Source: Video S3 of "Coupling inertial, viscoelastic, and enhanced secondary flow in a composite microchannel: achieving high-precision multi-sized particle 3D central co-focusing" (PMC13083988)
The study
The authors build a curved microchannel with semicircular obstacles on the inner and top walls, add hyaluronic acid to make the fluid viscoelastic, and test how polystyrene particles of several sizes and human white blood cells position themselves in the flow.

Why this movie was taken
It is a top view of the observation area, a straight channel (50 × 100 µm in cross-section) before the outlet. The contents are uncertain. The file caption says mixed particles (10, 12, 15 and 20 µm), but the file order and the text suggest white blood cells from lysed human blood, about 7–20 µm, in hyaluronic acid-PBS. Bright-field high-speed camera, no fluorescent marker; 4000 frames per second, 3 µs exposure, 640 × 480 pixels. Flow rates tested in the study were 20–600 µL/min; those in this file are not labelled, and it may join several clips. No printed clock or scale bar; playback speed not stated. The black-and-white strip at top left is not explained in the paper.

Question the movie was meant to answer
Where across the channel width do the particles or cells travel, and does this differ between flow conditions?

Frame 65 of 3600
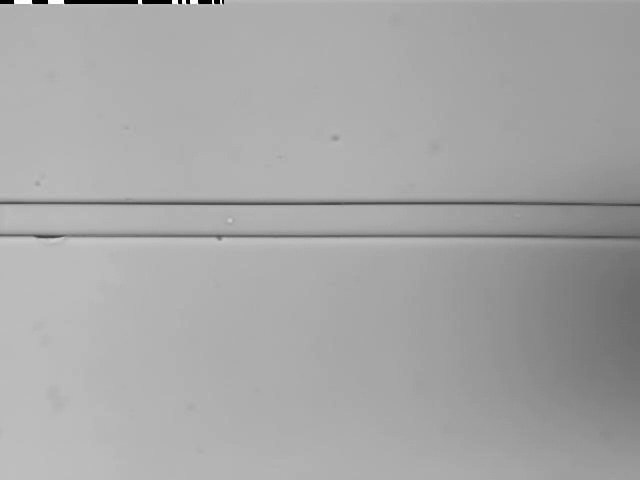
White blood cells are being carried passively through a straight outlet channel, their position across the width set by forces acting here and upstream. The opening cards identify the run as white-blood-cell focusing in top view at 20 µL/min, so the bodies are leukocytes, from small lymphocytes to larger granulocytes and monocytes, left after red-cell lysis. Hyaluronic acid, a long flexible polysaccharide, makes the carrier fluid elastic. In other viscoelastic flows, sheared polymer chains create uneven normal stresses that push cells toward low shear, often the centreline, while inertial lift balances wall repulsion against an outward push (PMC6680956). Curvature and obstacles add secondary flows that sweep cells sideways. Because these lateral forces rise steeply with size, larger cells should focus more readily; leukocyte softness can add its own drift from the wall. The test is how lateral position changes with flow rate.

At present the stream is sparse: one clear, round, refractile cell lies almost exactly midway between the walls, after a brighter and a fainter one a moment earlier. The channel width seen here is the 50 µm side, because the companion side view shows a channel about twice as wide. The mean speed should be near 0.07 m/s, too slow for visible smear. Central focusing would fit, but so few cells cannot distinguish it from chance. No nucleus or granules are resolved, so the cell type is unknown, and one frame gives no direction.

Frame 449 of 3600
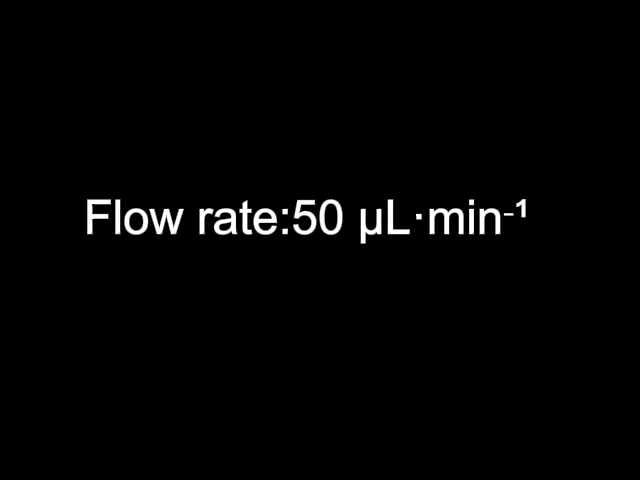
The leukocytes in the clip that just ended, run at 20 µL/min, travel in a loose central stream. About 48 sightings sampled through the clip centre on 52% of the width, with half of them between about 46 and 56% and a scatter of only about 4 µm. The most lateral lies near 26%, and none hugs a wall. That fits elastic and wall forces pushing cells toward the low-shear core, with focusing that is good but not single-file. The cells also differ: a compact pair or small cluster passes, then a larger, darker one, then smaller, fainter ones. This suits leukocytes of mixed size, though clumped cells, or cells at different depths, could look similar. I cannot follow any one cell between these moments, so the sightings are probably different cells.

The card announces 50 µL/min for the next clip. In this cross-section that means an average speed near 0.17 m/s, and faster flow should raise both elastic and inertial forces.

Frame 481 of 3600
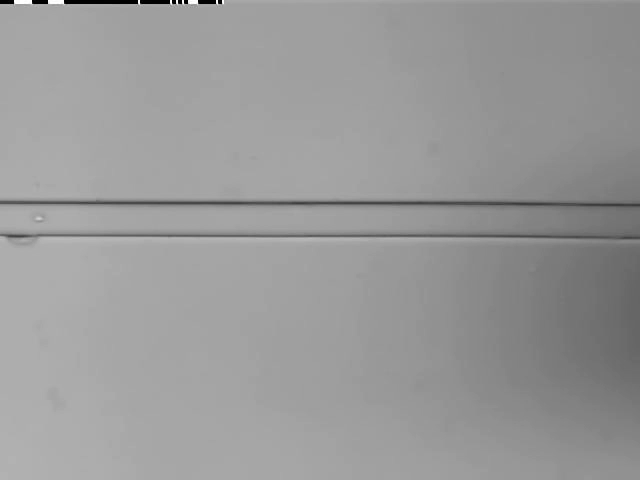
At the start of the 50 µL/min clip, the flow carries one small refractile leukocyte almost exactly midway between the side walls, with the rest of the visible channel empty. That position fits elastic forces from the stretched hyaluronic acid chains pushing it toward low shear, helped by repulsion from the walls. A single cell could also be there by chance, so the frame does not yet show tighter focusing than the 20 µL/min clip, and its depth is unknown.

The cell looks slightly longer along the flow. At this rate it would travel only about 1 µm or less during the 3 µs exposure, so blur is a poor explanation. A softly deformed leukocyte, a close pair or optical distortion are all possible. Judged against the 50 µm width, it is roughly 10–15 µm across, which suits a leukocyte.

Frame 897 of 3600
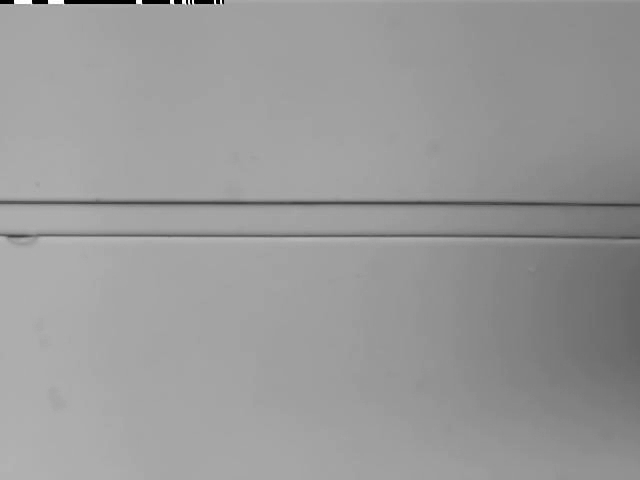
The flow at 50 µL/min still carries a sparse stream of leukocytes, now more loosely focused than at 20. Almost ninety sightings centre on about 55% of the width, with half between 47 and 65%, and their scatter rises from about 4 to 6 µm. Most outer cells lie on the side wall with the small bulge: about a quarter run beyond 65% of the way across toward it, and only a few lie short of 40%. Rare ones come within about a fifth of either wall. The opening centred cell was therefore only partly representative.

Lift and elastic forces probably keep most cells off the walls without fully erasing a sideways bias left by the curved, obstacle-lined section upstream. Fainter cells tend to lie further from the middle; they may be small leukocytes, which feel weaker focusing forces, but a different depth could also dim them. At the expected speed each cell would cross the view in roughly 6 ms, so these are probably different cells, not one drifting sideways.

The channel is now empty, a gap expected in dilute flow. No cell has visibly stuck to the walls.

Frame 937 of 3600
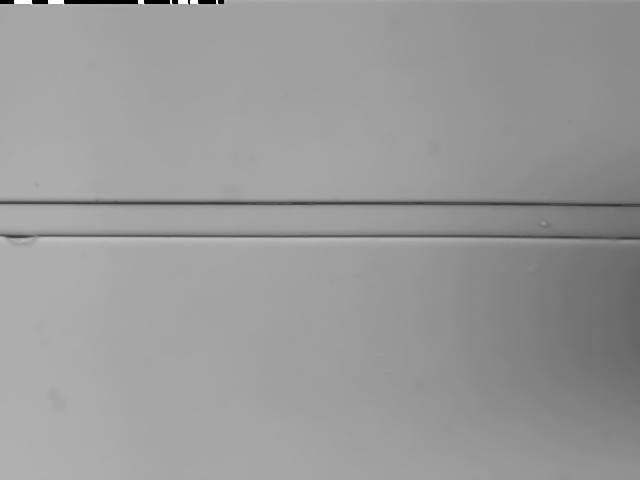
The flow now carries its leukocytes twice as fast: a card announcing 100 µL/min precedes this clip, implying a mean speed near 0.33 m/s and a crossing of the visible channel in about 3 ms. Doubling the speed should raise inertial lift about fourfold. It should also stretch the hyaluronic acid chains harder, although shear-thinning can limit the elastic gain. Sideways secondary flow in the curved section upstream strengthens too, so faster flow need not mean better centring.

The first visible cell travels about 60% of the way across, slightly toward the wall with the small bulge. That is the same side as most of the outer cells in the preceding clip, which fits a persistent bias from the curve and obstacles, but one cell cannot show whether focusing has tightened. Its small, bright, fairly compact outline gives no clear sign of flow-induced stretching.

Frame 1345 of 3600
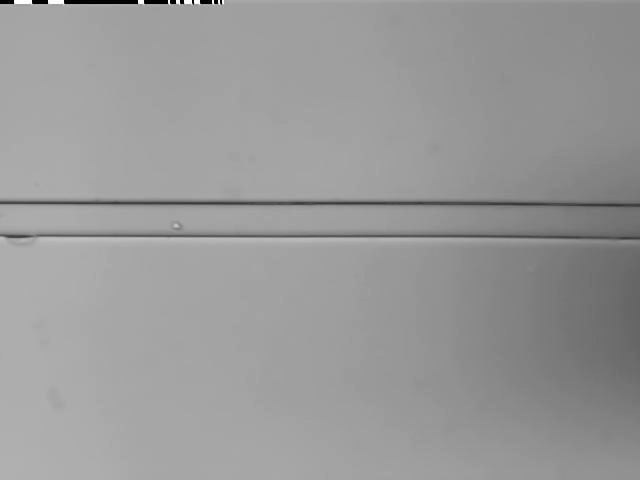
The flow at 100 µL/min still spreads its leukocytes over several paths, so doubling the rate has not visibly tightened focusing. About ninety sightings centre on 53% of the width with a scatter of about 6 µm, much as at 50. Most run between about 40 and 80% of the way across, and the current one is near 69%, toward the wall with the small bulge. At one moment a compact cell on that side shares the channel with a faint, slender one only about a fifth of the way from the opposite wall. Because the same flow carries both, a brief shift of the whole stream cannot explain the spread; size, stiffness, depth or entry path probably does.

The outer cells again favour the bulge side, about twenty beyond 65% against six short of 40%, which strengthens the case for a sideways bias left by the curve and obstacles. The slender body could be a deformed leukocyte, a red-cell remnant or debris: at the mean speed, exposure blur should be only about 1 µm. Stronger secondary flow upstream may offset the gain in lift, but position alone cannot test that.

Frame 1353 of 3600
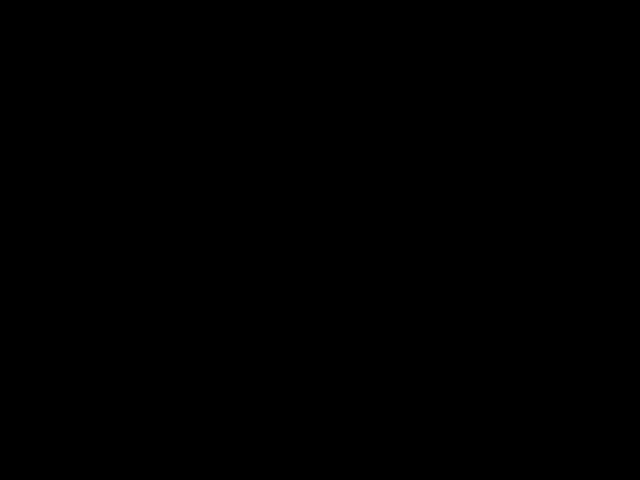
The leukocytes are out of sight: the picture goes black between clips, so this interval shows nothing about how they behave. The blackout is an edit and does not mean that flow stopped or the channel emptied. The last cell seen, about two-thirds of the way across, cannot be followed to the outlet.

The clip taken at 100 µL/min therefore closes with its cells still on several paths, as at 50 µL/min. Elastic and inertial forces probably had not brought every cell to one equilibrium position before it reached this straight section, or cells of different size and stiffness settle at different positions. A faster clip may follow, but no new rate is shown yet. If one does, a narrower spread would favour incomplete migration at the lower rates, whereas stable separate paths would favour sorting by size or stiffness.

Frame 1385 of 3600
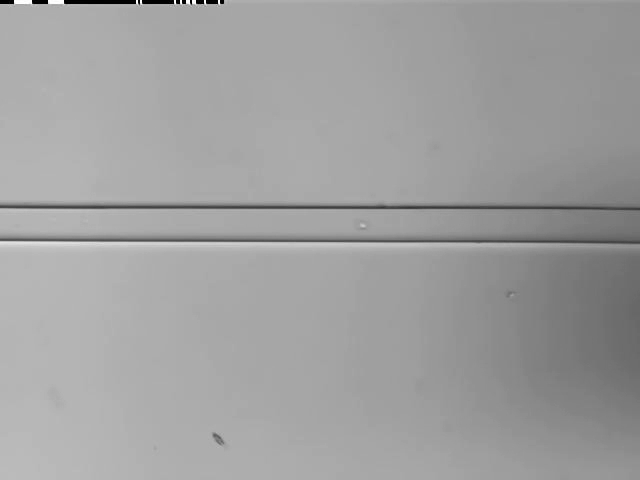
The flow now carries its leukocytes twice as fast again: a card announces 200 µL/min, which implies a mean speed near 0.67 m/s and a crossing of the visible channel in about 1.4 ms. The one clear cell, small and bright, travels just off the midline, about 54% of the way across. It sits closer to the middle than the last cell at 100 µL/min, as stronger inertial lift and further-stretched hyaluronic acid chains would predict. Cells this close to the midline were common at the lower rates, however, so tighter focusing is not yet shown.

The field has been repositioned and the wall bulge is no longer in view, so comparing sides with the earlier clips assumes that the camera kept its orientation. The cell stays compact, with no obvious stretching; shear is weakest near the centre, so a soft leukocyte there could keep its shape. Blur should add only about 2–4 µm along the flow.

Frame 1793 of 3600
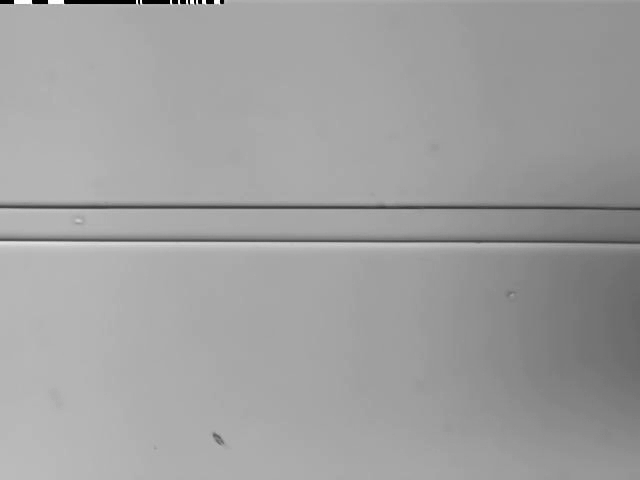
The flow at 200 µL/min draws its leukocytes back toward the middle. Among about 110 sightings the centre lies at 51% of the width, half fall between 46 and 57%, and about four in five within 40–65%. The scatter drops to about 5 µm from about 6 µm at 50 and 100, though it is no tighter than at 20. Outer paths become rarer but do not vanish: a few cells still run near 30%, or beyond 80% on the former bulge side. The modest tightening fits stronger elastic stress and lift, and favours incomplete migration at 50–100. The band is still not a single file: the current cell runs at about 40%.

Larger, faint, ring-like cells also pass, probably big leukocytes out of focus. In the companion side view at this rate, cells scatter by about 10 µm in depth, so depth does vary. A close pair could be stuck cells or two cells overlapping at different depths. Up to five cells share the view; faster flow alone should not crowd them, so the supply is probably uneven.

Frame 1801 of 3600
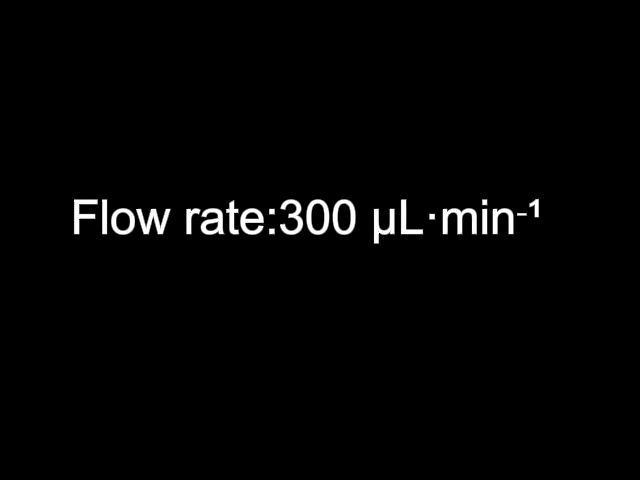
No leukocyte is visible now: a card announcing 300 µL/min has replaced the channel, so the focusing seen at 200 µL/min can be neither followed nor updated. That clip closes with a loose central band and a few outliers rather than a single file, its last visible cell about 40% of the way across.

If the card describes the next clip, the mean speed rises to about 1 m/s and each cell crosses the visible channel in about 1 ms, or roughly four camera frames. Inertial lift should be about 2.25 times that at 200 µL/min, while shear-thinning may hold back the elastic gain from hyaluronic acid. A narrower band would support incomplete migration at lower rates. A broader or shifted one would suggest that secondary flow from the curve and obstacles, or inertial lift away from the centre, is beginning to win. Exposure blur should reach about 3–6 µm, so slight elongation alone would not show leukocyte deformation.

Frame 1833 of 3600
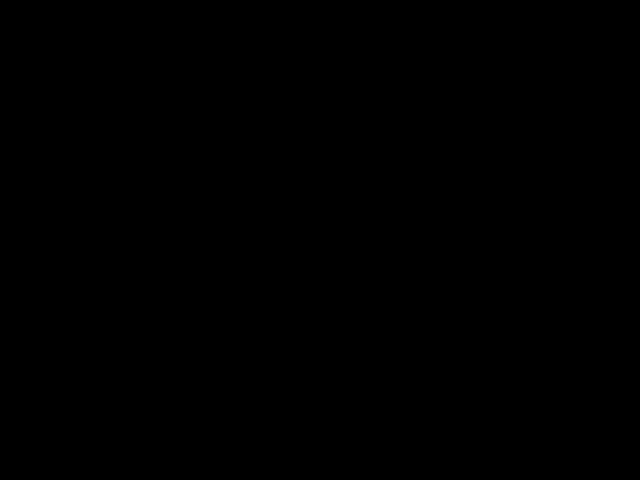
The leukocytes remain out of sight: the 300 µL/min card has given way to a black screen, so this interval shows nothing about how they travel at that rate. The blackout is an edit and says nothing about whether the flow stopped or the channel emptied.

The evidence therefore still ends with the loose central band at 200 µL/min, with most cells at 40–65% of the way across and a few outside it. Whether 300 µL/min narrows that band, as stronger lift and elastic stress might, or spreads it, as stronger secondary flow or outward lift might, has to wait for visible cells. Because the clips are joined, any difference in the next one would compare separate cells under separate conditions, and would not show individual leukocytes moving to new positions.

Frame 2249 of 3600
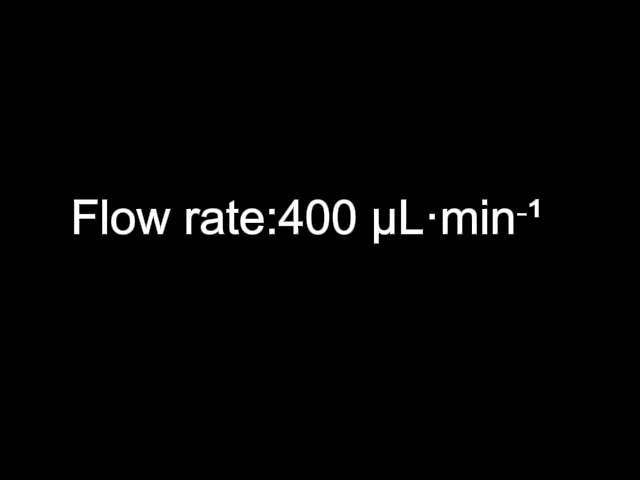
The flow at 300 µL/min spreads its leukocytes wider than at 200, so faster flow has not kept narrowing the band. About ninety sightings still centre on 55% of the width, but their scatter rises from about 5 to 6.5 µm. Cells run as far as 30% on one side and 83% on the other, and about a third fall outside 40–65%. Near the end a bright, elongated cell and a fainter companion share the channel at about 70–75% of the way across, on the former bulge side. Incomplete migration at low rates cannot be the whole explanation.

Stronger secondary flow from the curve and obstacles may carry some cells off-centre. Outward lift may also be gaining: in another shear-thinning polymer flow, one central stream split into two as flow rose, because shear-gradient lift grew and the elastic force reversed near the centre (PMC9781382). Cells also look more drawn out than at 200; exposure blur contributes, and deformation may too.

A card now announces 400 µL/min, implying about 1.3 m/s and roughly 1.8-fold greater inertial lift.

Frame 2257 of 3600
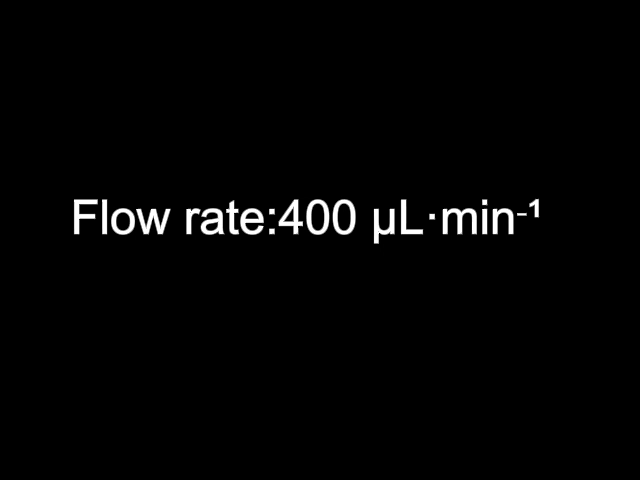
No leukocyte is in view: the 400 µL/min card simply stays up, so this interval adds nothing about how the cells behave at that rate. The last evidence is still the 300 µL/min clip, in which most cells passed near the middle while others spread to both sides, as far as 30% and 83% of the way across.

More cells on outer paths at 400 µL/min would support outward inertial lift or upstream secondary flow overtaking elastic centring. If they gather mainly on one side, a bias from the curve and obstacles would be the likelier cause; if on both sides, outward lift would be. A return to the tight central band of 200 µL/min would instead suggest that the wider spread at 300 was a fluctuation.

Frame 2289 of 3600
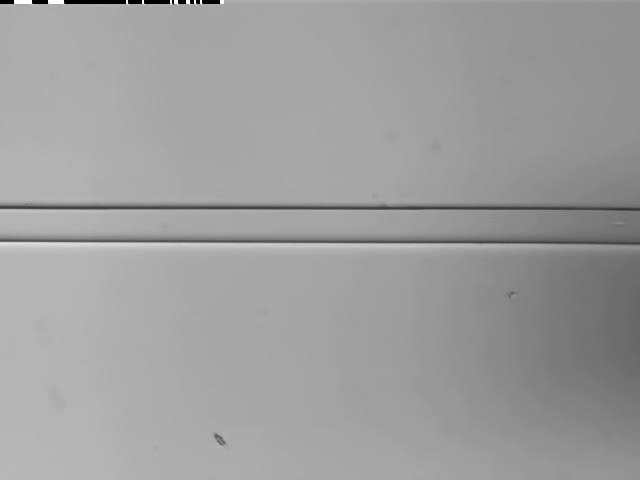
The flow, now at 400 µL/min, carries one clear leukocyte about 42–45% of the way across, slightly off the midline and away from the former bulge side. A much fainter body, if it is real, lies near 54%. Both fall within the central band that held most cells at 200 µL/min, so this first view gives no support for a stronger outward shift. Elastic push from the stretched hyaluronic acid chains may still be holding cells near the low-shear core, but one or two cells cannot rule out other paths.

The clear cell is drawn out along the flow, roughly 15–20 µm long against the 50 µm width. Exposure blur should add about 4–8 µm at this rate, so it explains part of that length but perhaps not all. A stretched leukocyte is possible, as is a close pair. The faint body may be small or at another depth.

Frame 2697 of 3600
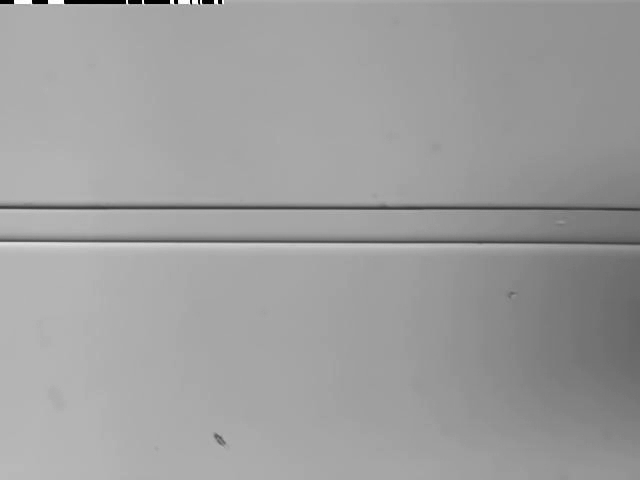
The flow at 400 µL/min no longer holds its leukocytes in one central band. About 55 sightings scatter by about 9 µm, against 5 µm at 200 and 6.5 µm at 300. Roughly half still run at 40–65% of the way across, but about 40% lie beyond 65% on the former bulge side, many near 80–86%. Only a few lie short of 40%, the outermost near 24%. The spread is therefore lopsided, and the current cell near 42% belongs to the remaining central group.

Elastic centring by the hyaluronic acid chains apparently no longer dominates at this speed. Outward inertial lift should act toward both sides, so the lopsidedness points to an added sideways bias, probably secondary flow from the curve and obstacles; uneven supply could contribute. A centre at 85% leaves a leukocyte's edge within a few micrometres of the wall.

Fewer cells are seen than at 200, and contrast is lower, so faint ones may be missed. Slower fluid at the wall would blur near-wall cells less, so their compact look does not show that central cells are more deformed. None stays at the wall.

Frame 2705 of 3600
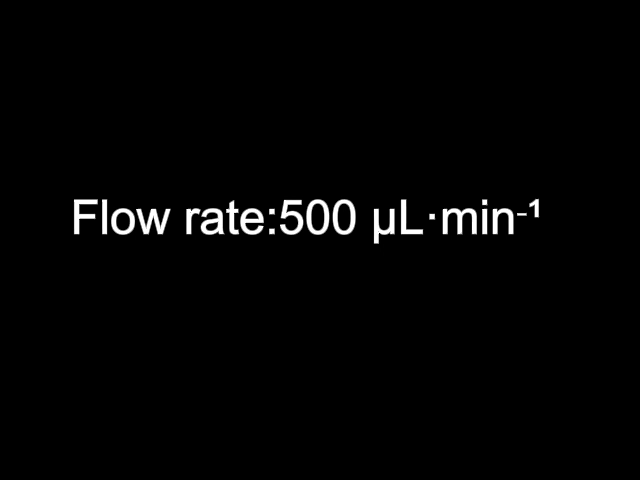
The leukocytes are out of sight again: a card announcing 500 µL/min has replaced the channel, so the 400 µL/min clip closes with its last cell about 42% of the way across and its paths having run from about 24 to 86%. Across the clips so far, the cells are tightly central at 20, somewhat looser at 50–100, tight again at 200, looser at 300 and clearly scattered at 400. That fits elastic centring that holds up to about 200 and then loses ground to inertial and secondary-flow forces. It is not a single optimum, because 20 is at least as tight as 200.

If the card describes the next clip, mean speed rises to about 1.7 m/s and inertial lift to roughly 1.6 times that at 400. Repeated off-centre paths would confirm a loss of elastic control; a central band would argue against it. Exposure blur of about 5–10 µm will make leukocyte stretching harder still to judge.

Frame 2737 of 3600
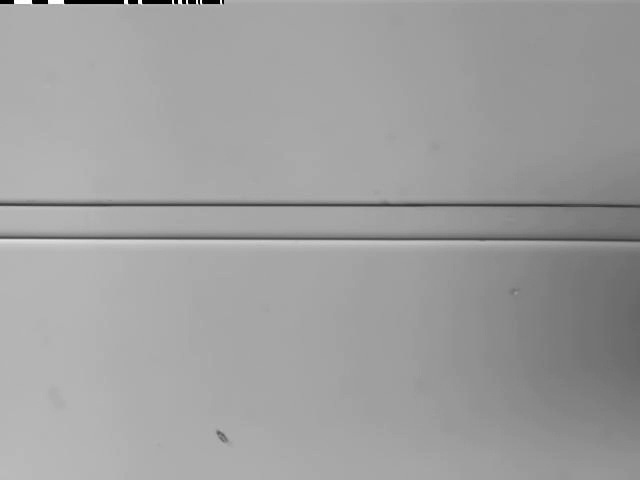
The flow, now at 500 µL/min, has no clear leukocyte in view at this first look, so nothing yet shows whether off-centre paths persist at this rate. A barely visible streak lies about one-third of the way across, but it is too faint to count as a cell. The specks outside the walls are not in the stream.

At a mean speed near 1.7 m/s, a cell would cross the view in about 0.6 ms, or roughly two camera frames. Speed alone should not empty the channel, because for the same suspension the average number of cells in view depends on concentration. This is more likely a chance gap in a dilute, uneven supply, helped by the weak contrast of fast, blurred cells. Cells that settle or clump before the inlet could also thin it, though nothing here shows that.

No new body is stuck along the walls, so the leukocytes have left no visible sign of adhesion after the earlier clips.

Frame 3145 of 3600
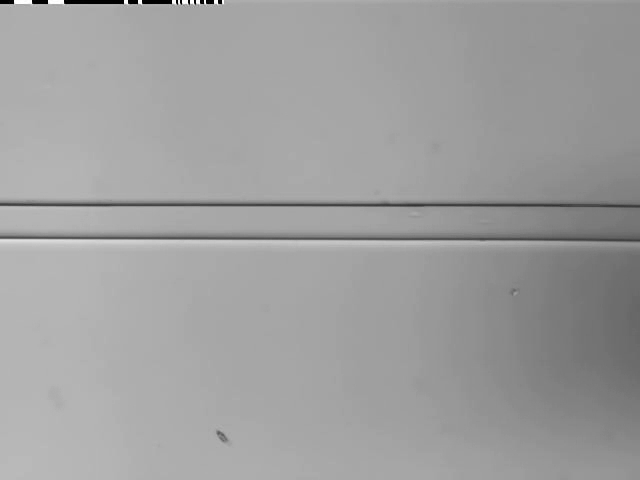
The flow at 500 µL/min carries its leukocytes on widely separated paths, from about 17 to 87% of the way across, so elastic centring no longer dominates as it did at 200. About forty sightings scatter by about 11 µm, at least as widely as at 400, and only about a third lie at 40–65%. Cells now run on both sides of the midline: about ten short of 40%, several near 17–25%, and about seventeen beyond 65%. One frame shows two cells near opposite walls at once, and the current one runs near 23–26% with a fainter one nearer the middle. Spread to both sides suits outward inertial lift better than a shift of the whole stream toward one wall, though secondary flow, size and depth could add to it.

The cells are drawn out, with images about twice as long as wide. In the companion bead movie at the same rate, beads look only about 1.2 times as long as wide, so blur alone probably does not explain it and leukocyte stretching is likely. Defocus, or a different exposure for the beads, could still contribute.

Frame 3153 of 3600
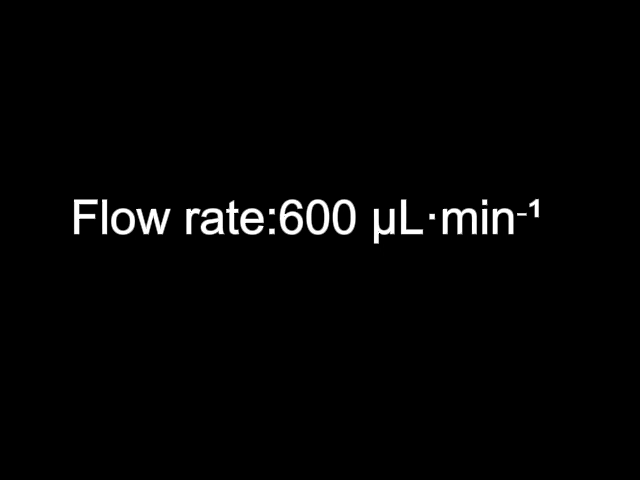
The leukocytes are out of sight: a card announcing 600 µL/min has replaced the channel, so the 500 µL/min clip closes with its last two cells near 25% and 44% of the way across. Nothing here shows whether they kept those paths to the outlet.

If the card describes the next clip, this is the top of the tested range. Mean speed rises to about 2 m/s and inertial lift to roughly 1.4 times that at 500, while shear-thinning probably limits any further elastic push from the hyaluronic acid chains. Cells repeatedly off-centre on both sides would support inertial lift or secondary flow overtaking elastic centring. A return to the central band seen at 200 and below would undercut the idea that centring fails at high rates. Exposure blur of about 6–12 µm, similar to a leukocyte's own diameter, will make elongation a poor guide to cell stretching unless it is compared with rigid beads.

